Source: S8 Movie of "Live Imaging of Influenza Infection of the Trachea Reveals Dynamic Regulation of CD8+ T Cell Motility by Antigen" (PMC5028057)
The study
The authors set up the trachea of living, anaesthetised, ventilated mice as a site for multiphoton imaging, and follow how CD8+ T cells move in the tissue on different days of an influenza infection.

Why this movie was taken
It is the day 6 example in a series of 3D animations covering several days after infection. C57BL/6 mice received spleen cells from OT-I x GFP donors, whose CD8+ T cells (green) recognise the ovalbumin peptide SIINFEKL, and were then infected intranasally with X31-OVA-I, an influenza virus carrying that peptide. White is the second harmonic signal from collagen of the outer sheath of the trachea. One panel: a 3D volume in a box, reconstructed from the time-lapse and rotated, so some apparent motion is the changing viewpoint. Scale bar 100 µm. A colour bar labelled Time is at the bottom; frame interval and duration are not given.

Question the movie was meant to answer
Where in the depth of the tissue are the T cells relative to the outer collagen, and how do they move at day 6?

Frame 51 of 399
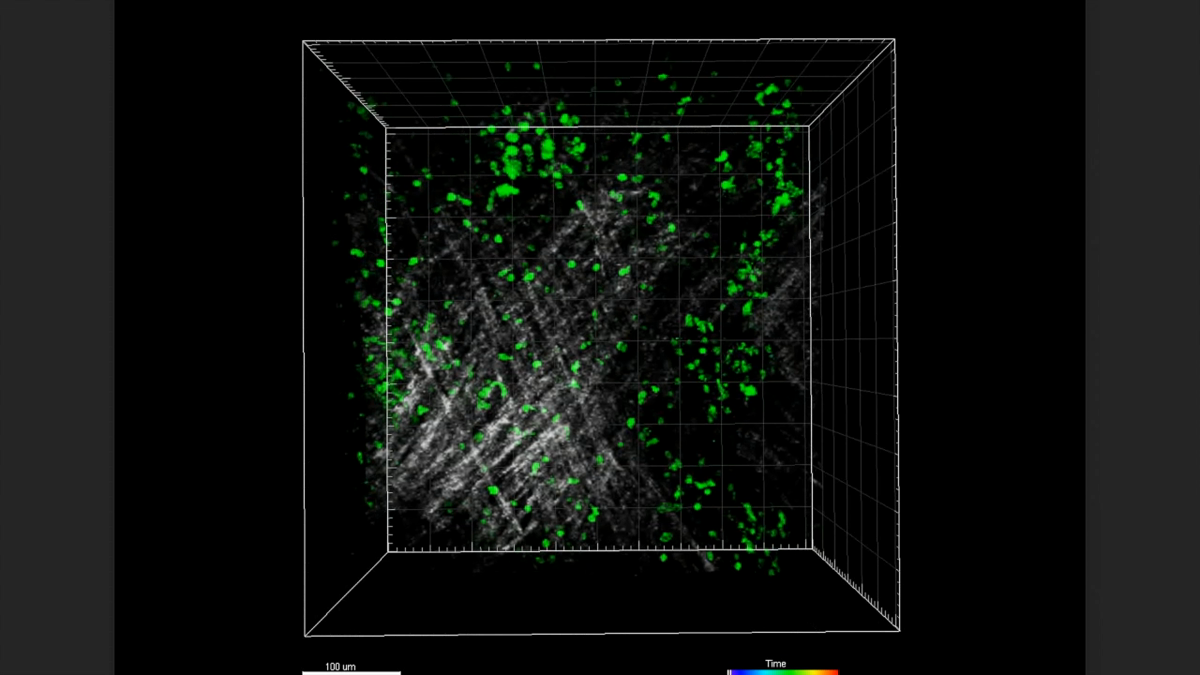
The mouse trachea is an airway tube whose virus-permissive epithelium lines the lumen, over a vascularised lamina propria, with cartilage rings and a collagen-rich sheath outside. Influenza replicates mainly in that epithelium. In other work, naive CD8+ T cells are primed in draining lymph nodes, divide over several days, then leave the blood through inflamed airway vessels and look for infected cells presenting viral peptide on MHC class I. OT-I cells recognise SIINFEKL on H-2Kb, so X31-OVA-I makes infected cells their targets. The experiment asks how deep these effectors lie beneath the sheath at day 6, and whether they travel or linger.

At this moment the tissue already holds a large OT-I population: well over a hundred GFP+ bodies, many about the size of an activated lymphocyte, which fits expansion and recruitment. Their distribution is uneven, with single cells scattered across the sheath region and denser groups in areas with little collagen signal. Those groups may mark vessel exits, infected patches or simply accessible tissue; no marker here distinguishes these. Most cells look rounded, while a few are elongated or curved, suggesting migration, though touching cells could look similar. The sheath shows crossing fibre bundles, but this nearly face-on view cannot settle which cells lie beneath it, and one time point cannot show motility.

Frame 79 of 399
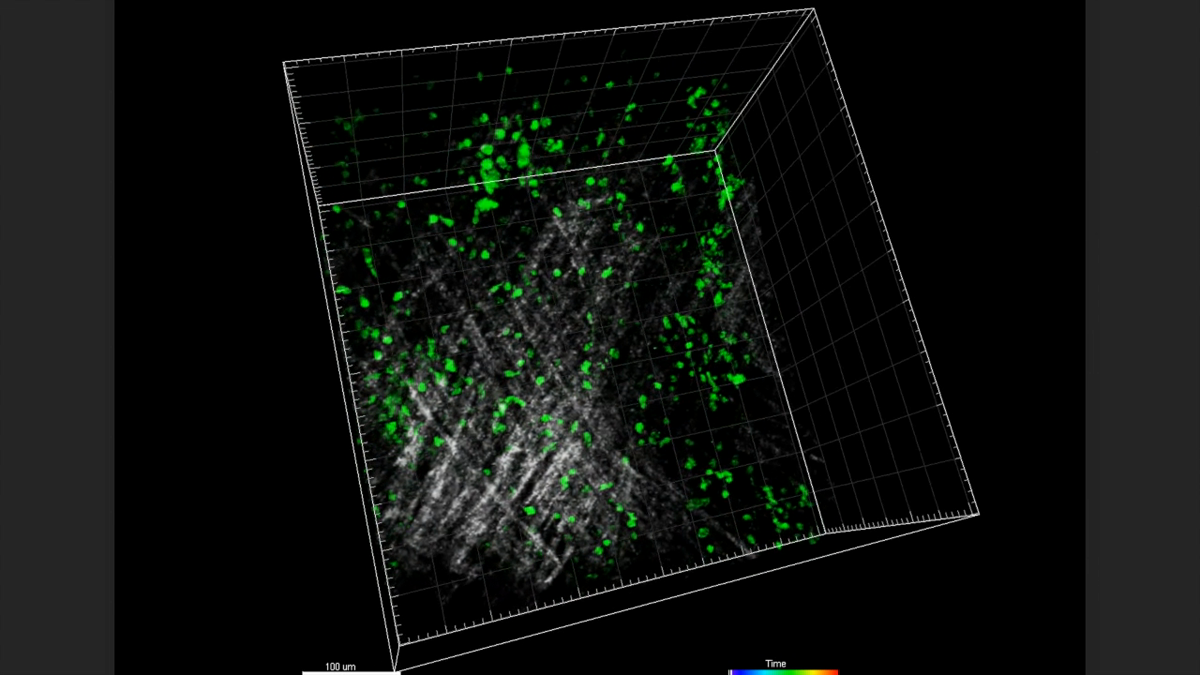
The OT-I cells do not visibly migrate over this interval. The tissue is being turned while the time marker stays at its start, so this is probably one biological moment seen from a new angle. Single cells, the dense groups and the fibre bundles keep recognisable arrangements, and their gradual shifts follow the rotation. Nothing here tells us whether the effectors are patrolling or held at infected targets.

The curved GFP+ body over the sheath keeps its arched form as the view tilts, so it is not just an effect of one viewing angle. It could still be one elongated T cell squeezing along matrix or several touching cells. The tilt begins to reveal that the OT-I population occupies a volume rather than a single sheet, but the view is still too oblique to place most cells above, within or beneath the collagen.

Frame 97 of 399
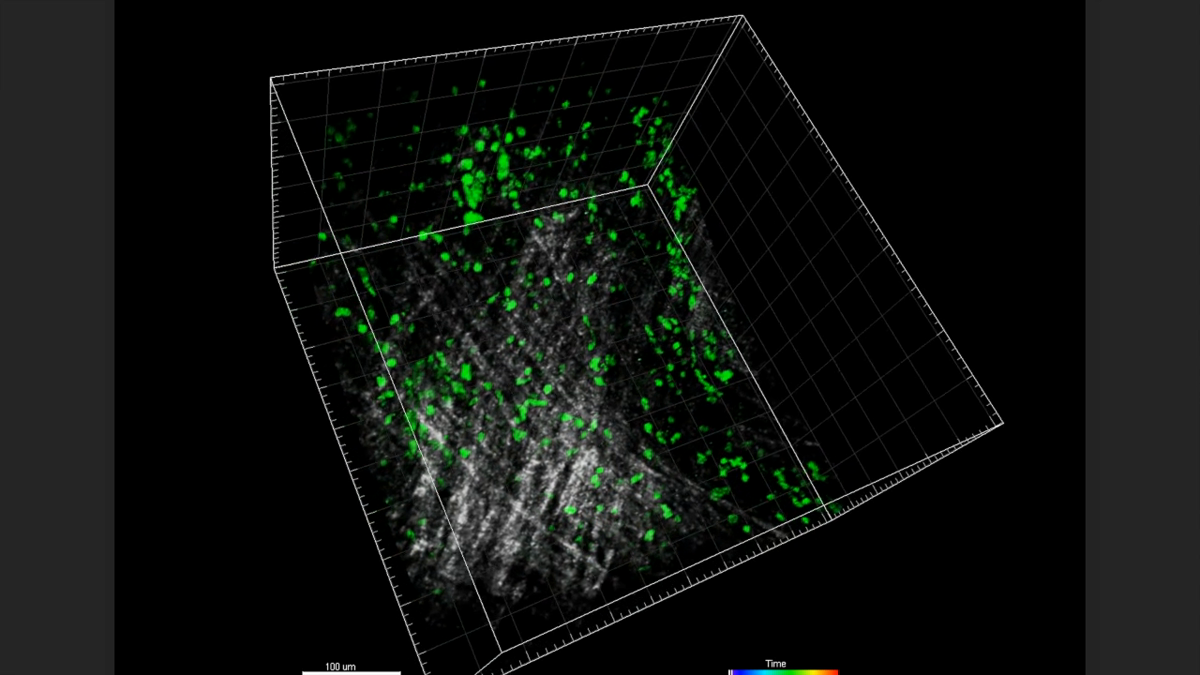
The OT-I cells still show no migration of their own. The time marker has not moved, so the tissue is held at one moment while the view tilts further, and T cell motility remains untested.

The tilt does carry depth information. Many effectors shift relative to nearby collagen bundles, most clearly in the dense group on one flank and among cells over the thick fibres, so these T cells sit at a different depth from the fibres they appear to overlap. That would fit cells in the lamina propria or epithelium beneath the sheath, where infected targets are expected, but an edge-on view is needed to tell which side they occupy. On the opposite flank, cells close up into a narrower band beside faint fibres, perhaps a layer following the curved airway wall.

The arched GFP+ body now looks stepped and lobed, which weakens my earlier view that its arch was independent of angle and makes several neighbouring cells more plausible.

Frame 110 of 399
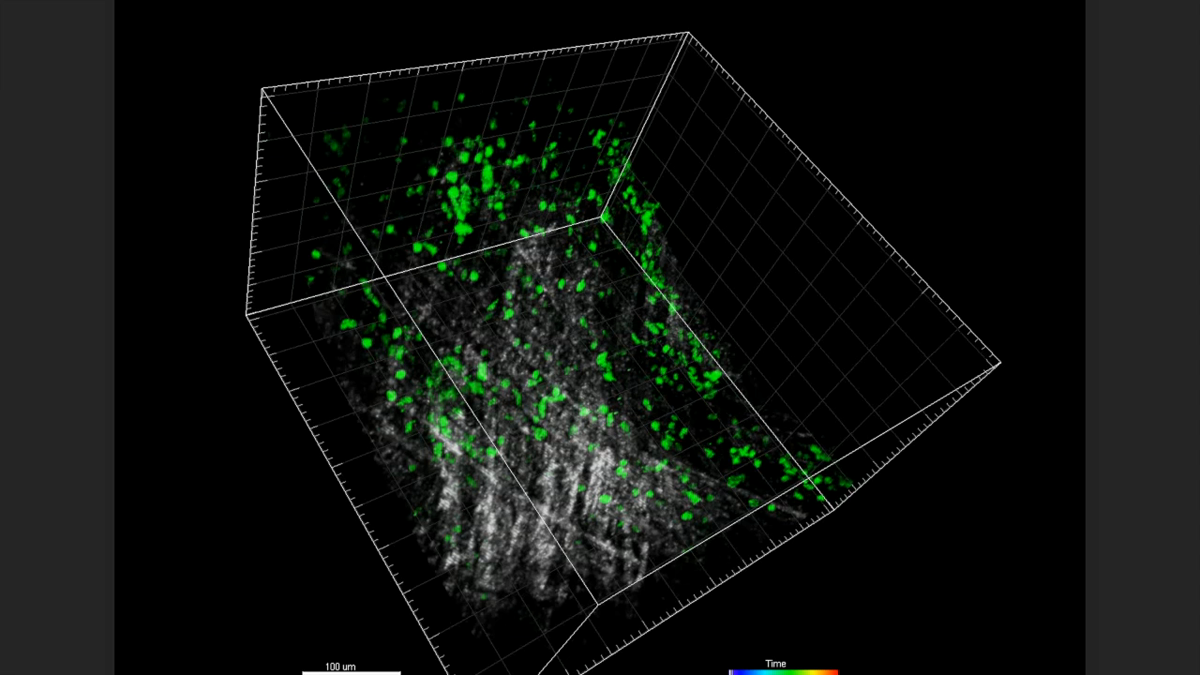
The OT-I cells still show no movement of their own. The time marker has not advanced and neighbouring cells keep their arrangement, so this is the same day 6 moment turned further. It says nothing yet about patrolling versus arrest.

The T cells are starting to separate in depth from the sheath. As the tissue tilts, the thickest collagen bundles slide away from many of the cells that overlay them, leaving their near ends almost free of OT-I cells. A consistent offset like this suggests that many effectors occupy a layer next to the bundles rather than being woven among them. On one flank, the cells close up into a narrow, curved band with faint fibres along its outer edge, as expected if they follow the inner side of the bent wall. That is probably lamina propria or epithelium, where antigen would be presented, but neither is labelled. Some cells still overlap collagen, so a true side view is needed to establish whether any lie within the sheath.

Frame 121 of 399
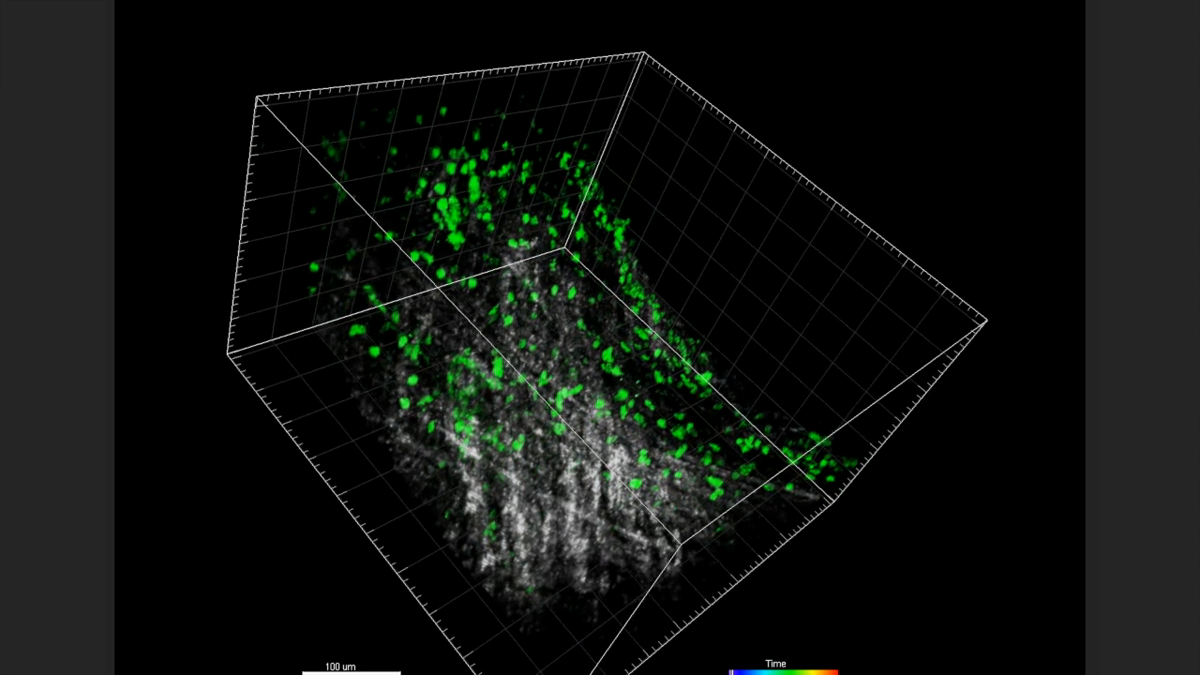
The OT-I cells still show no migration: the time marker has not left its start, and neighbouring cells keep their order as the same day 6 tissue turns. Arrest and patrolling remain indistinguishable.

The turn compresses the flank population into a thinner, curved band, supporting a sheet of effectors that follows the tracheal wall. The faint fibre fringe beside it has narrowed, so I was too quick to call this the inner side of the wall; that offset depends on viewing angle.

Over the sheath, dimmer GFP+ bodies form a loose ring around a collagen-poor centre, at the end of the thick bundles. The ring persists through the turn, so it may be real: T cells gathered around a vessel, gland or infected focus are possible, as is a chance overlap of depths. Most of the thick bundles remain sparsely populated, but a few dim cells shift with them and may lie within or close to the sheath.

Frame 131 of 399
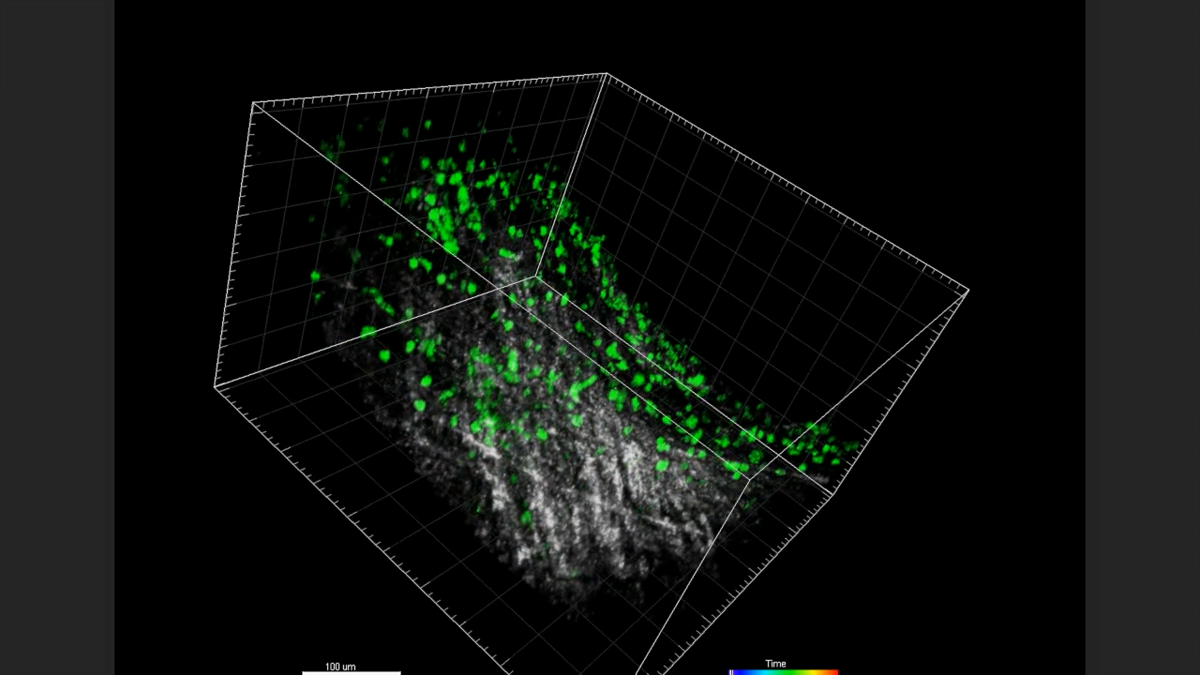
The OT-I cells are still held at one moment, with the time marker at its start and neighbours keeping their order, so motility remains untested. What emerges is their depth. As the tissue turns toward its side, most effectors gather along one face of the wall, in a nearly continuous curved layer from the dense group to the far end, while the thick collagen bundles slide to the opposite face and are left mostly bare.

The T cell layer appears to lie on the concave side of the bend. An airway wall is concave toward its lumen, so this again favours an inner position, in lamina propria or epithelium near the likely infected targets, though the view is still oblique and neither tissue is labelled.

A few dim cells stay among the thick bundles through the turn, which supports a small population in or near the sheath. The loose ring narrows and partly closes, so I now think chance overlap of depths more likely than before.

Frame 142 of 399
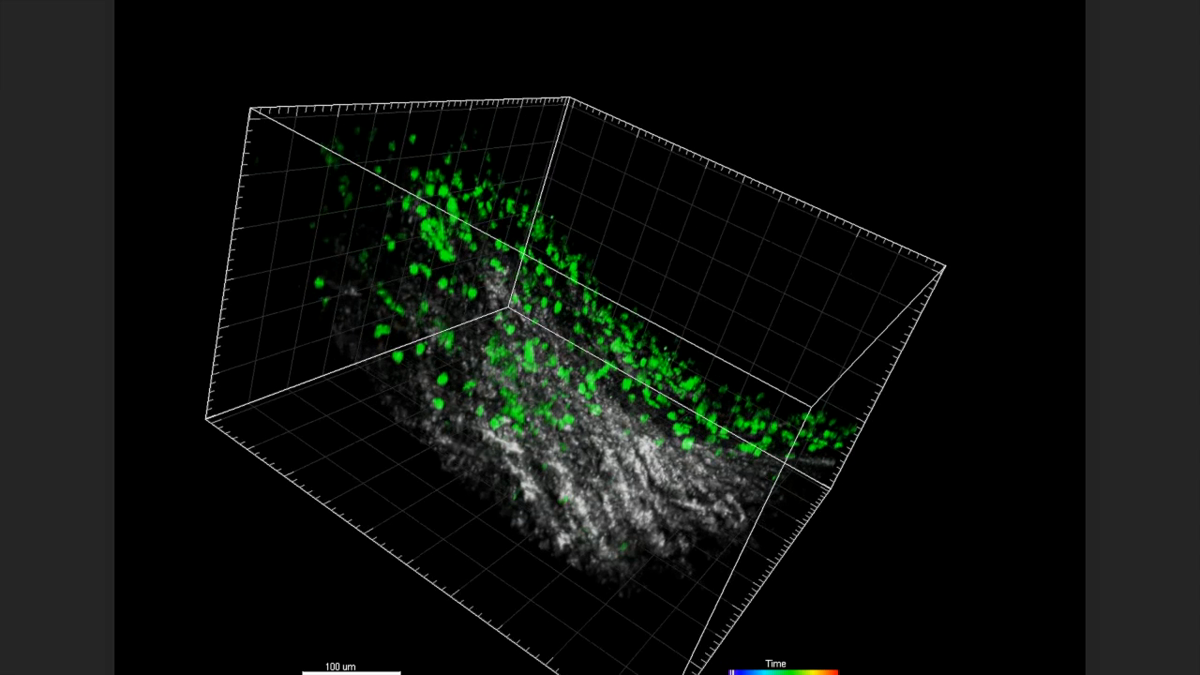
The OT-I cells are still held at one moment, with the time marker at its start, but their layering is clearer. As the wall turns closer to edge-on, the effectors on the flank draw together into a compact curved band several cells deep, with the thick collagen bundles foreshortened along its other side. At the far end, a thin fibre strand runs just beside the band, and nearly all the T cells there lie on one side of it. That is the best local evidence so far that most cells sit next to the sheath rather than within it.

The band bends one way at the dense group and the other toward its far end, so my use of its concave face to identify the lumen side was too confident. Lamina propria or epithelium remains probable.

The loose ring has collapsed into an irregular patch that still overlaps collagen. Those cells may lie within the sheath or be seen through it.

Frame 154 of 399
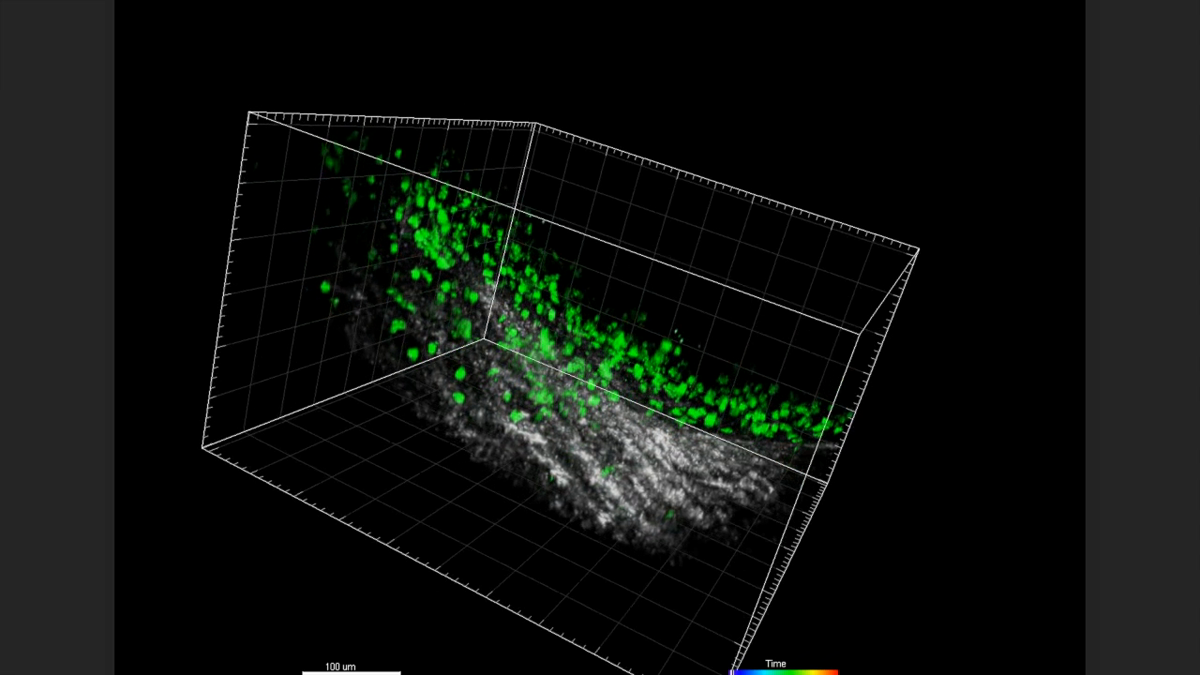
The OT-I cells are still held at one moment, with the time marker at its start, so their motility remains untested. What the turn adds is where the irregular patch sits. Its cells slide across the collagen toward the main band and the gap between them closes, so they lie at a different depth from the fibres and probably belong to the same layer, rather than being woven into the sheath. Their paler look is not evidence of this: GFP and collagen signal simply add along the line of sight, and cells over collagen in the face-on view show the same mixture.

At the far end, the T cells stay stacked a few deep on one side of the thin fibre strand, with almost none across it. If this collagen is the outer sheath, the layer lies inward of it, probably in lamina propria or epithelium, where infected cells could present SIINFEKL.

Two dim GFP+ bodies remain among the thick bundles. One becomes easier to see as the angle changes; they are still candidates for rare cells in or near the sheath.

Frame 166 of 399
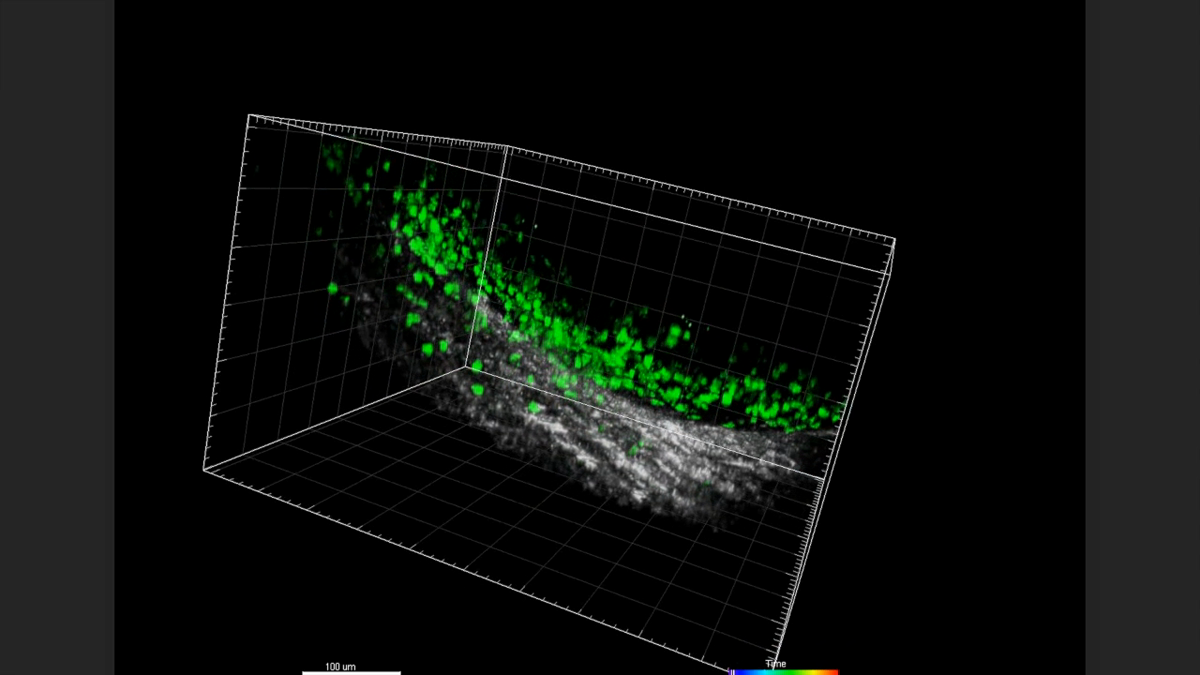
The OT-I effectors now resolve into one main layer against one face of the collagen sheath. As the wall turns closer to edge-on, the cells of the irregular patch slide off the fibres and merge into the band, leaving that stretch of collagen almost bare. This shows that they share the layer's depth rather than the sheath's. Comparing the views so far, most T cells that overlie collagen stand roughly 30 to 60 µm off the brightest fibres, nearly all on the same side. At the far end, the layer ends sharply at the collagen but is ragged on its other side, where scattered dimmer cells extend several cell widths away. Those are probably effectors deeper in the mucosa, toward the epithelium, although signal lost with depth could also dim them.

A minority does not join the band: a few bright, rounded cells and the dim pair still overlie the fibres. Their shifts through the turn place most of them only about 15 to 30 µm inward of the brightest collagen, near the edge of the tissue closest to the viewer, which projects them across the sheath. One bright body sits at nearly the depth of the fibres. None needs to be on the outer face. The time marker stays at its start, so motility remains untested.

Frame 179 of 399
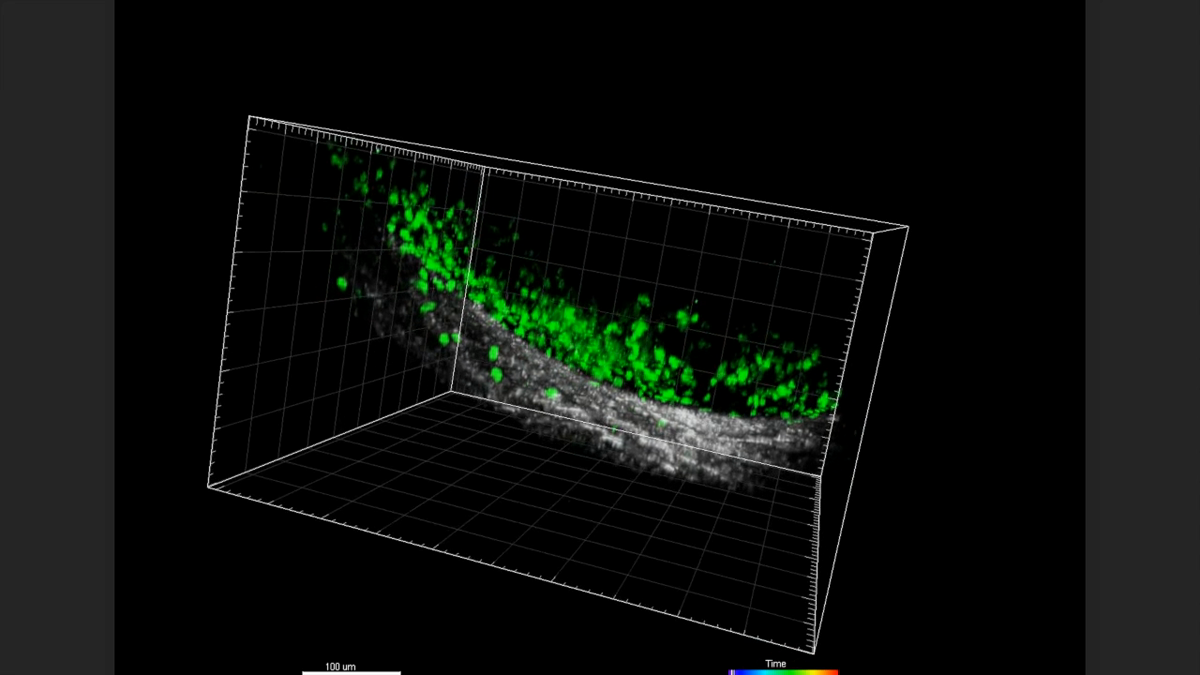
The OT-I effectors now form a mucosal layer with a clear boundary against the sheath. As the wall turns almost edge-on, the collagen thins to a band, and nearly all the T cells lie on one side of it along most of its length. The two layers share one continuous bend, with the T cells on its concave side. This partly restores the lumen-side reading I had withdrawn, and fits effectors in lamina propria or epithelium, where infected cells could present SIINFEKL.

The layer is several cells thick and less even than the "nearly continuous" sheet I described: a sparse gap opens before the far-end group, perhaps patchy recruitment or a structure that excludes cells.

Shortly after frame 170 the recording also takes its first step forward in time, hidden within the rotation. Most cells, including the rounded ones over the sheath, reappear in the same places, while a minority in the layer and the dense group change position or appear and vanish between one frame and the next. That is the first hint of T cell movement, but one step cannot give direction or separate migration from imaging variation. The rounded cells still overlap the collagen band in this view, as cells at its inner margin would when the wall is seen slightly tilted.

